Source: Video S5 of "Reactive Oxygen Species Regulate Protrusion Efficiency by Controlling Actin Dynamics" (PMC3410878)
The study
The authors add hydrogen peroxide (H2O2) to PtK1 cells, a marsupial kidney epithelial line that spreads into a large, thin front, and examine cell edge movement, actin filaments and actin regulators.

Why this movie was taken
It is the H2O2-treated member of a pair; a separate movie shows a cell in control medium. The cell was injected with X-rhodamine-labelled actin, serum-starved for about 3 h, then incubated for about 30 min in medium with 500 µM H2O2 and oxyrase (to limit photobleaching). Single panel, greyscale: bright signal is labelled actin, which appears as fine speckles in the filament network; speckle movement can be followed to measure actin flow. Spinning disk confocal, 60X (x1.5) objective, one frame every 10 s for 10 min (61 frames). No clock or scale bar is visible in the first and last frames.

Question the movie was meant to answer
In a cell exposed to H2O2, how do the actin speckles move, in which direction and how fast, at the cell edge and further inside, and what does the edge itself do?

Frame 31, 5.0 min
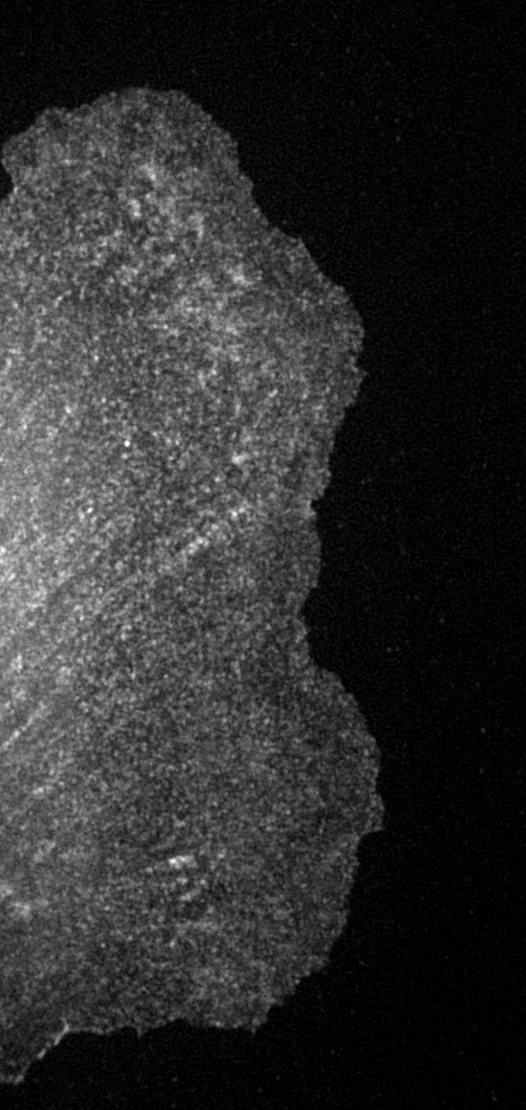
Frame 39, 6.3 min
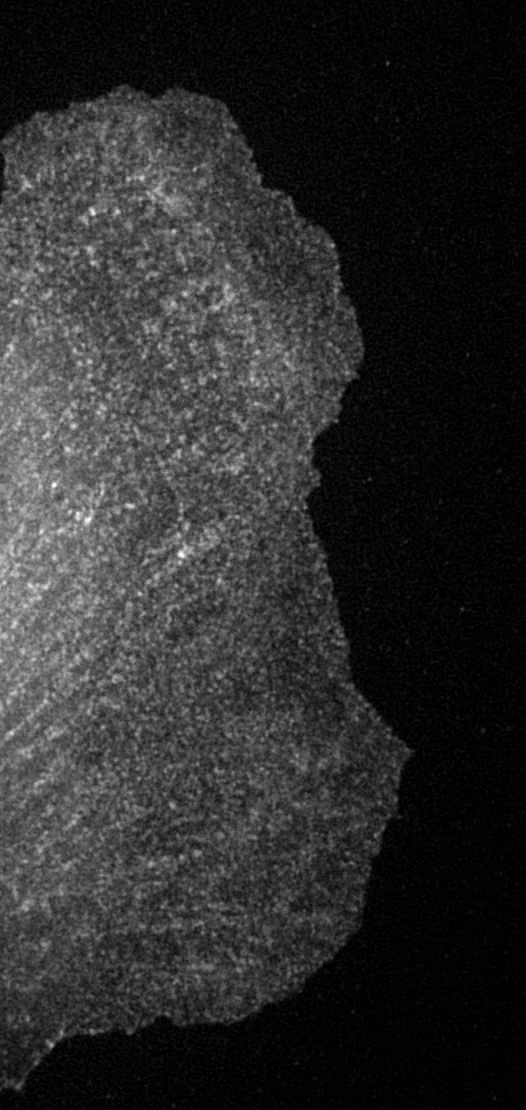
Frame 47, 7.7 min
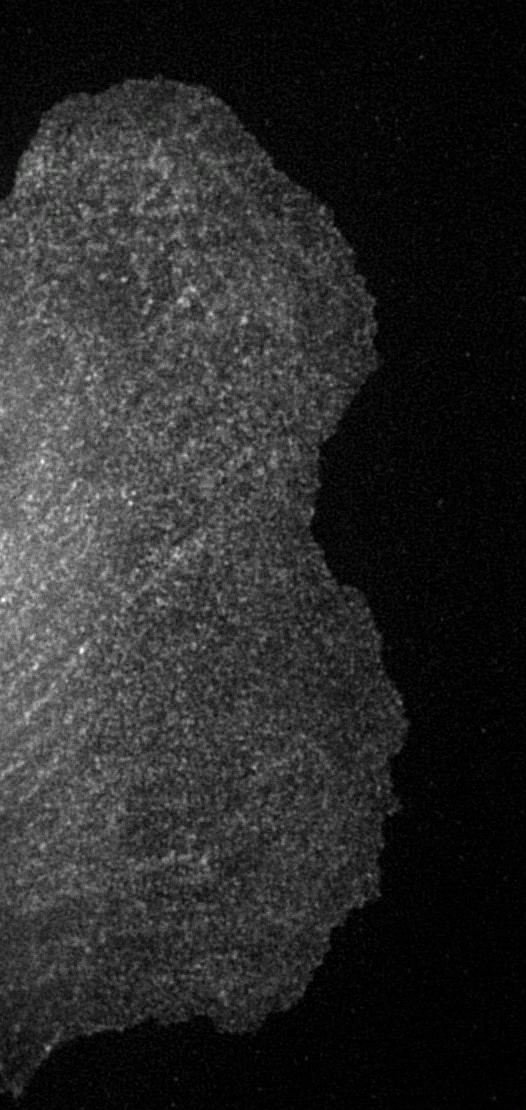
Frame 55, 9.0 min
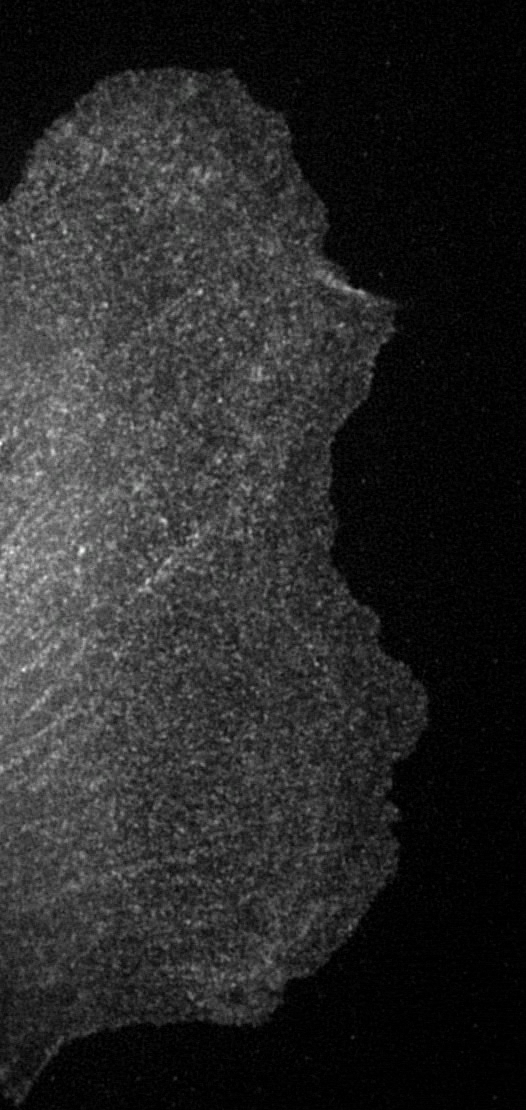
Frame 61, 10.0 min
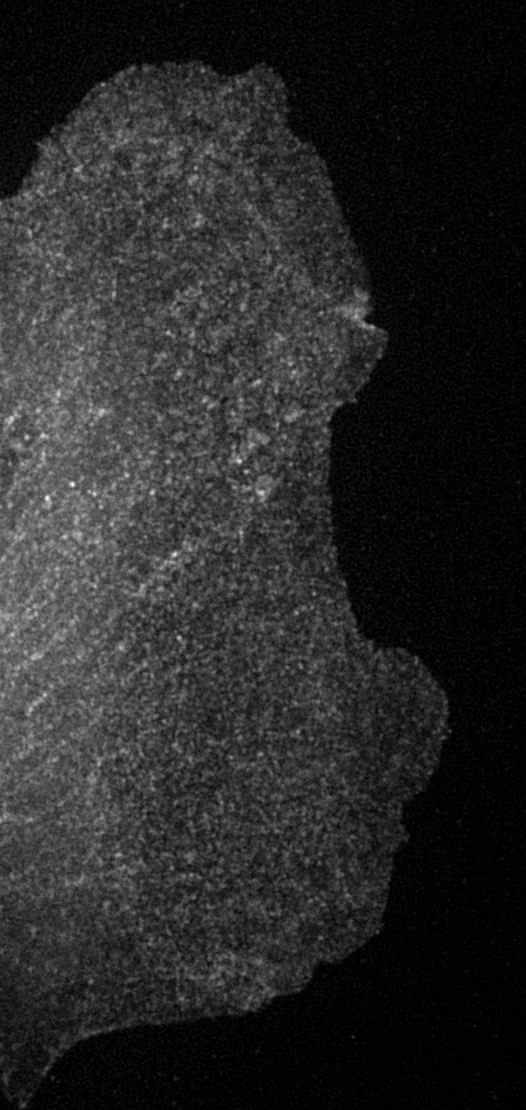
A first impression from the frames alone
The shoulder collapse may peel or fold the sheet out of the focal plane, leaving a haze beyond the tip. The shoulder membrane pulls in from about 8.2 min. Actin along the retracting margin becomes a sharp bright line, and around 8.2 to 8.8 min a faint, blurred extension continues past the side lobe's tip into cell-free space. The bright line then shortens from its inner end and condenses beside the tip while new sheet refills the notch. The notes left open compacted network versus a lifted fold. The blur outside the footprint favours material above the focal plane, such as a curled edge, or a retraction fibre still tied to the glass. Inward flow rises only close to this edge, so a small local loss of adhesion could have released the margin. This is inferred, because neither height nor adhesions are labelled.

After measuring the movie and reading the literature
Retracting edge forms bright rim; lifting unproven
In one cell, a stretch of the front edge pulled back and its actin gathered into a bright rim that rode inward with the normal actin flow, while a faint smear briefly stuck out past the neighbouring tip; this may be an ordinary ruffle bending upward, but the movie cannot show height.

The decisive test cannot be made here: neither height nor adhesion was imaged. The available stand-in, how soft the edge looks, proved unspecific. Of 2,399 comparable stretches of edge elsewhere in the movie, 36 were as soft as this margin and the softest, in ordinary thin sheet, exceeded it. So I cannot tell whether the sheet lifted.

What is seen is solid. Late in this H2O2 movie a short stretch of the front, between the shoulder and a side-lobe tip, withdraws. The fastest step, frames 50 to 51, is 6.5-9 px in 10 s, two to three times local flow. Actin at the margin then brightens to about twice the interior. Among seven retraction episodes found in the movie, only this one built such a rim; the other six reached 1.3-1.4 times. A faint extension leaves the tip from frame 50, is longest at 52-57, and reaches up to 26 px, about 1.7 µm, past ground the cell had covered. Background and fixed debris are steady, so drift and noise are poor explanations.

A retraction fibre is unlikely: it should lie where the cell had been and stay put, but this streak occupies new ground and slides with the lobe. Two readings remain close. In one, the edge bends up as a peripheral ruffle and its corner overhangs the glass (about 50%). In the other, the network compacts flat, leaving a thin, dim corner (about 38%). The fast first step and the haze on new ground lean to the former. The sharp rim, the narrow streak after frame 53 and the equally soft ordinary sheet lean to the latter.

The rim rides inward at about 3.4 px per frame, near the speckles beside it (about 3.1), while new sheet grows ahead. Flow near the margin rises about 29%, little or not at all further in, and peaks after the fastest edge step. That gives no support to a flow burst as trigger. It does not show that adhesion failed.

None of three other actin movies, viewed as sampled frames, repeats the rim with haze. The H2O2 phase-contrast movie shows folds moving in from the edge before treatment too; one event says nothing about H2O2.

The source text passages and Figures 1, 2 and 8 do not report the event. Ruffles formed by upward bending of the edge are known (PMC4029798). This is one likely ordinary event. A z-stack with a membrane dye and interference reflection would decide.

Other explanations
1. Flat, in-plane compaction: protrusion stops and flow or contraction condenses the lamellipodium into a rim, with a very thin, dim sheet or protrusion at the corner. About 38%. For: sharp rim riding with flow; equally soft edges occur in ordinary thin sheet, including this margin during regrowth. Against: the fast first step; the haze extends further past prior ground than this window's baseline.

2. Filopodium or microspike, slightly out of focus. About 7%. For: similar length; spikes occur at a comparable corner in control. Against: spikes viewed elsewhere look more compact.

3. Retraction fibre tied to the glass. About 3%. For: narrow tapered streak at 54-57. Against: lies on never-covered ground and slides from y about 300 to 320.

4. Artefact (drift, focus shift, codec smear, motion blur). About 2%. Against: fixed debris, no intensity jump at 50-59, rest of edge unchanged, persists about nine frames.

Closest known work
Nearest opened: PMC4029798 (passages). It defines peripheral ruffles as "formed by the upward bending of the leading edge" and follows extension then ruffling in PC-3 cells. Same: the proposed geometry and sequence. Differs: Rac1 optogenetics, no speckle flow. Left as new: only the speckle-level timing of one event in a PtK1 cell.
PMC3410878 (source, passages opened): same cell, averaged flow only.
Not opened, search openings only: PMC2535565 (flow slows as adhesions form), PMC12752515 (Rap2 at retracting lamellipodia ruffles), PMC8553091 (clutch model generating actin arcs).

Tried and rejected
- Edge softness as proof of lifting: rejected after ranking against 2,399 other runs; 36 match or exceed 3.2 px, 9 reach 4, the softest being 5.2.
- Fluorescence just outside a mask in all movies: dominated by debris, spikes and dim sheet.
- Haze reach elsewhere on the edge (second list): inflated where the sheet is dim.
- Streak Gaussian widths: noisy beyond x about 406.
- Fast-loss ranking in other movies: masks fail as those movies bleach. Bright edge patches in S8 reached 371 px in early frames, similar in size to this rim; shape and cause not examined.
- Intensity balance: confounded by inflow and new growth.

